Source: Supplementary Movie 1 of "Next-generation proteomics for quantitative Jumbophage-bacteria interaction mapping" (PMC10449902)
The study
The authors use size-exclusion fractionation and mass spectrometry to map protein interactions in Pseudomonas aeruginosa infected with the jumbophages ϕKZ or ϕPA3. These phages build a large protein shell inside the host cell that encloses the phage DNA. Candidate shell-associated proteins from the proteomics were tagged and checked by fluorescence microscopy.

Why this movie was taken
It is the time-lapse of one candidate, ϕKZ gp36 (PHIKZ036). P. aeruginosa PAO1 cells express gp36 fused to mNeonGreen from an arabinose-induced construct (overexpressed) and are infected with ϕKZ; by the methods, imaging follows about 50 min of infection at 30 °C. Cells lie on an agar pad with DAPI. Grey: phase contrast, showing the cells. Blue: DAPI, used to stain phage DNA. Green: gp36-mNeonGreen. Single merged panel, 100× objective, widefield epifluorescence. 25 frames; the frame interval is not stated and no clock is printed. Scale bar 2 µm.

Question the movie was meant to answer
Where is gp36-mNeonGreen in the infected cells relative to the phage DNA and its shell, and how does it behave over time?

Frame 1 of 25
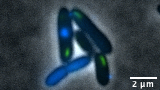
The system is *Pseudomonas aeruginosa* being remade by ϕKZ. In earlier work, the phage replicates its DNA inside a protein shell, the phage nucleus, while the host chromosome is broken down; how completely is disputed (PMC8314001, PMC7589130). A spindle of the phage tubulin PhuZ centres this shell, mRNA leaves for translation in the cytoplasm, and capsids dock on the shell to be filled with DNA. The movie asks whether overexpressed gp36-mNeonGreen joins this compartment or stays apart.

One cell shows an established infection: phage DNA is gathered into a single compact DAPI focus, about 0.6 µm across, near midcell, as expected for a phage nucleus, although the shell itself is unlabelled. Its gp36 is concentrated in a short elongated body toward one pole, about 1.5 µm from the DNA, with a much fainter patch near the opposite pole. A neighbouring cell holds a similar gp36 rod but no clear DNA focus, so this assembly may not need a phage nucleus; it could be a real structure or an overexpression aggregate. The long cell has only a dim polar patch.

The constricted pair stains with DAPI throughout and shows no evident gp36; its envelope is probably compromised, letting in dye that intact cells largely exclude. Small DAPI points at two cell surfaces could be adsorbed virions, but this is a guess.

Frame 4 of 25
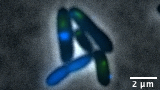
The gp36 assembly is mobile, not anchored at the pole or on the phage nucleus. In the infected cell it leaves its polar position, its signal briefly overlaps the DNA, then it reappears as a tilted rod against the DNA's opposite side and ends as a dim, broad patch farther along, about 2 µm from its start. It probably slipped between shell and envelope; overlap in this widefield projection does not show entry into the nucleus. The DNA focus also shifts slightly away from gp36 and flattens, perhaps because the nucleus turned or was nudged.

In the neighbour without a clear DNA focus, the rod also moves inward from the pole and shrinks to a dimmer spot in a haze. Similar motion there hints that a mature nucleus is not required, so a drifting aggregate remains possible, as does PhuZ-driven transport. The haze could mean partial disassembly, or a body tumbling out of focus. The long cell's polar patch stays put.

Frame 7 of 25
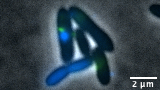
The gp36 body in the infected cell stays intact and remains free to move, now returning to the flank of the phage nucleus. The dim patch sharpens into a bright rod along the cell axis, then lies against the side envelope, and finally tilts across the shoulder of the DNA focus. So rapid a recovery suggests the earlier dimming was a compact body moving out of focus, not disassembly. The rod touches the DNA's edge without spreading around it, unlike a shell coat; docking and chance contact in the crowded cytoplasm both fit. The DNA focus holds near midcell and looks rounder again, so the nucleus seems far more constrained than gp36, as expected if PhuZ centres it.

In the cell without a DNA focus, the gp36 signal crosses to the opposite side as a broad glow, again probably defocused. The long cell's polar patch fades to haze, through defocus, dispersal or bleaching. The thin cell's faint gp36 signal shifts to its contact with the infected cell; which cell holds it is unclear.

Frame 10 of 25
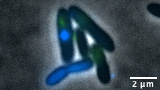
The gp36 body in the infected cell does not stay docked on the phage nucleus. It leaves the flank of the DNA, swings from crosswise to lengthwise and drifts roughly half a micrometre back toward the near pole, where it stays as a dimmer streak. The DNA focus remains round and in place. Contact between the two was therefore brief, which argues against gp36 being a stable shell component here, although overexpression could leave surplus protein outside.

The cell without a DNA focus shows the same restlessness: its broad glow condenses into a bright spot at the cell margin, then blurs again farther along the cell. This supports a compact body moving through focus rather than repeated disassembly; the phase halo exaggerates its brightness there. The thin cell's signal slides along that cell's own flank and back, so the thin cell probably holds it. The long cell's haze briefly regathers into a dim spot, making bleaching alone unlikely. Back-and-forth motion fits confined diffusion better than steady PhuZ-driven transport.

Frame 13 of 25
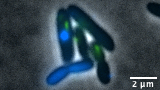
The gp36 body in the infected cell returns to the phage nucleus but keeps changing its contact site. It first touches one shoulder of the DNA focus, then appears blurred on the opposite shoulder, slightly overlapping the DNA, and ends as a sharp lengthwise rod just poleward of it. Repeated contact without capture fits a body wandering around an obstacle that it has already passed once; weak, reversible binding remains possible. The focus stays round and centred but has widened steadily, to about 0.75 µm from 0.6 µm at the start, probably because phage DNA is still replicating inside the shell.

The faint patch near the pole, there from the start, persists beside the moving rod, so this cell holds at least two gp36 pools. The cell without a DNA focus has lengthened from about 2.3 to 3 µm and begins to narrow at a waist, probably a division site, so it is still growing. Its gp36 briefly includes a small spot at this waist beside the broad glow, then sharpens into a bright body near its pole with haze behind. The signal summed over that region has nearly doubled since the start, so gp36 is probably still accumulating there. The thin cell's signal moves into its interior and back to its flank, strengthening its assignment to that cell.

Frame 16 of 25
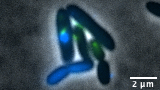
The gp36 body in the infected cell now lingers at the poleward face of the phage nucleus, staying within about half a micrometre while its orientation keeps changing. From its lengthwise position it drops onto the DNA's edge as a short cap, backs off toward the opposite shoulder, then returns as a rod tilted the other way. Such pivoting fits weak, reversible binding or a body corralled against the nucleus, but not incorporation into the shell, since gp36 never wraps the DNA. The focus stays round and nearly still, and the dim patch nearer the pole persists.

In the long cell, the haze gives way to a thin streak, roughly 1.1 µm long, along the side facing the thin cell, and it holds there. The gp36 body probably came into focus against the envelope, although its assignment at this cell contact is uncertain. The thin cell's flank signal and the polar spot in the cell without a DNA focus barely move, so mobility is intermittent, perhaps reflecting crowding or transient trapping at the envelope. That cell's waist deepens meanwhile, as expected if it is dividing.

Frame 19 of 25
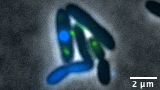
The phage nucleus does not trap the gp36 body in the infected cell. The body leaves the poleward face of the DNA, appears within one frame as a blurred patch just beyond the DNA's other side, then sharpens into a rod that keeps tilting about 1.2 µm past the DNA focus. It probably squeezed out of focus between shell and envelope, as on its first passage, so the nucleus is an obstacle it can pass in both directions. The focus stays near midcell and continues to enlarge, now about 0.8 µm across, and no gp36 remains visible on it. A shell that is growing without taking up visible gp36 further weakens a stable shell role. The dim patch at the pole it left persists, supporting a second gp36 pool.

The thin cell's body slides about 0.4 µm along its flank, becomes compact and brightens markedly, through sharper focus, added gp36 or both. The long cell's streak holds, perhaps pinned at the envelope. In the cell without a DNA focus, the bright gp36 spot barely moves and does not cross the waist, consistent with a division barrier.

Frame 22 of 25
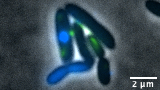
The gp36 body in the infected cell keeps reorienting in the cytoplasm beyond the phage nucleus instead of rebinding it. The rod turns from tilted to lengthwise, then shifts about 0.3 µm across the cell to the opposite flank and blurs, probably by moving out of focus. It stays 0.9-1.2 µm from the centre of the DNA focus, which holds near midcell and is slightly larger than before. Sideways drift and turning with little net progress along the axis fit confined diffusion better than directed transport by PhuZ. The faint patch at the far pole persists.

In the cell without a DNA focus, the compact spot lengthens into a streak along the cell axis, from about 0.5 to 0.9 µm. A rod seen partly end-on may have swung into the focal plane, but its summed signal also rises, so added gp36 may contribute. Beyond the waist, one or two faint spots now appear and change place from frame to frame; the other half probably has small gp36 bodies of its own, formed there or passed through before closure. The thin cell's body and the long cell's streak barely move, consistent with trapping at the envelope. DAPI points sharpen beside one end of the streak; they could be virions or released DNA.

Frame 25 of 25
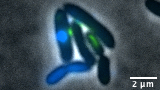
The gp36 body returns to the phage nucleus, so leaving it in the previous frames was no lasting separation. Within one frame the dim patch is replaced by a sharp rod touching the poleward shoulder of the DNA focus. The rod then gives way to a small cap on the DNA's flank and finally a weak glow across the whole focus, much as when the body first crossed it. The body has probably slid above or below the nucleus and lost focus; spill-over from the thin cell's bright spot adds to the glow on that side, and entry or disassembly cannot be excluded. The DNA focus ends at about 0.9 µm, half again its starting width, still near midcell, and the faint far-pole pool persists.

In the cell without a DNA focus, gp36 sharpens into a lengthwise streak about 1 µm long, probably a pivoting rod that may also have grown. Faint spots still shift about beyond the narrow waist, and the two halves have not visibly separated. The thin cell's body and the long cell's streak hold position.

Overall, overexpressed gp36 forms mobile bodies that touch the nucleus only transiently and never visibly coat it. Weak shell binding or a native role remains untested here.

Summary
ΦKZ is known to replicate its DNA inside a protein shell, here visible only as a DAPI focus in one cell. Timing can be given only by frame. That focus stays near midcell and broadens steadily from about 0.6 to 0.9 µm between frames 1 and 25. The dye signal in the permeable pair stays constant, so this probably reflects phage DNA accumulating, although display saturation may exaggerate the width and dye uptake may contribute. The same paper's gp64 movie shows a similar focus appearing near a pole, moving to midcell and enlarging. The host cell here barely lengthens and does not lyse.

Overexpressed gp36 forms a compact body, about 0.6 µm long, that wanders. It starts near a pole (frame 1), crosses the nucleus (2-3), touches the DNA's far shoulder (7), lies just beyond it (13), crosses back to the original side (17-22), then returns to the DNA and blurs over it (23-25). A fainter pool stays near the other pole throughout.

The neighbour without a DNA focus lengthens from about 2.3 to 4 µm and deepens a waist, so it is probably uninfected, yet its gp36 body also moves. Its summed gp36 signal more than doubles, while the infected cell's shows no comparable rise, as expected if infection limits expression from the construct. Body formation and motion therefore probably need neither nucleus nor PhuZ. Small, slow gp36 signals also persist at cell contacts.

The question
The movie answers partly. In the one clearly infected cell, gp36-mNeonGreen is mainly a separate, mobile cytoplasmic body. It meets the DNA's edge in frames 3, 7, 11-14, 16 and 23, but its centre lies more than 1 µm away in frames 1, 5, 18-20 and 22. It never visibly rings the DNA focus, even as the focus enlarges. In frames 2 and 24-25 a weak glow covers the DNA, most simply a defocused body passing above or below. This argues against stable, abundant incorporation into the shell and fits chance contact or weak binding.

The shell is unlabelled, only one infected cell is clear, and widefield projection hides depth. A dim shell-bound fraction, or native gp36 competing with the fusion, therefore cannot be excluded. Brief overlaps do not show entry.

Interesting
First, gp36 bodies appear in a cell that keeps growing and constricting. gp36 may self-assemble without other phage proteins, or the fusion may aggregate; protein aggregates in *E. coli* also wander by diffusion (PMC3636022). I am fairly confident the body is present, less sure the cell is uninfected. Induce gp36 without phage, vary arabinose and compare an endogenous tag or electron tomography.

Second, nearly all of that cell's gp36 stays on one side of the waist (clearest in frames 13-25), so one daughter may inherit most of it, as with bacterial aggregates. The other half is not empty: faint, shifting spots appear there from about frame 20. Whether they formed there or came through the waist is unknown. Confidence is moderate, from one cell. Follow divisions with a membrane dye and an aggregate-marking chaperone.

Third, the spot between the infected and thin cells roughly doubles in brightness (frames 13-25), and the long cell's streak, about 1 µm long, stays in a narrow intercellular gap, with DAPI points sharpening beside its end late on. Assigning these to particular cells, or to pinning at the envelope, is uncertain. They could be envelope-bound gp36 or extracellular material, perhaps with virions or released DNA. Confidence is low. Test with separate channels, a membrane dye, three-dimensional imaging and isolated cells.

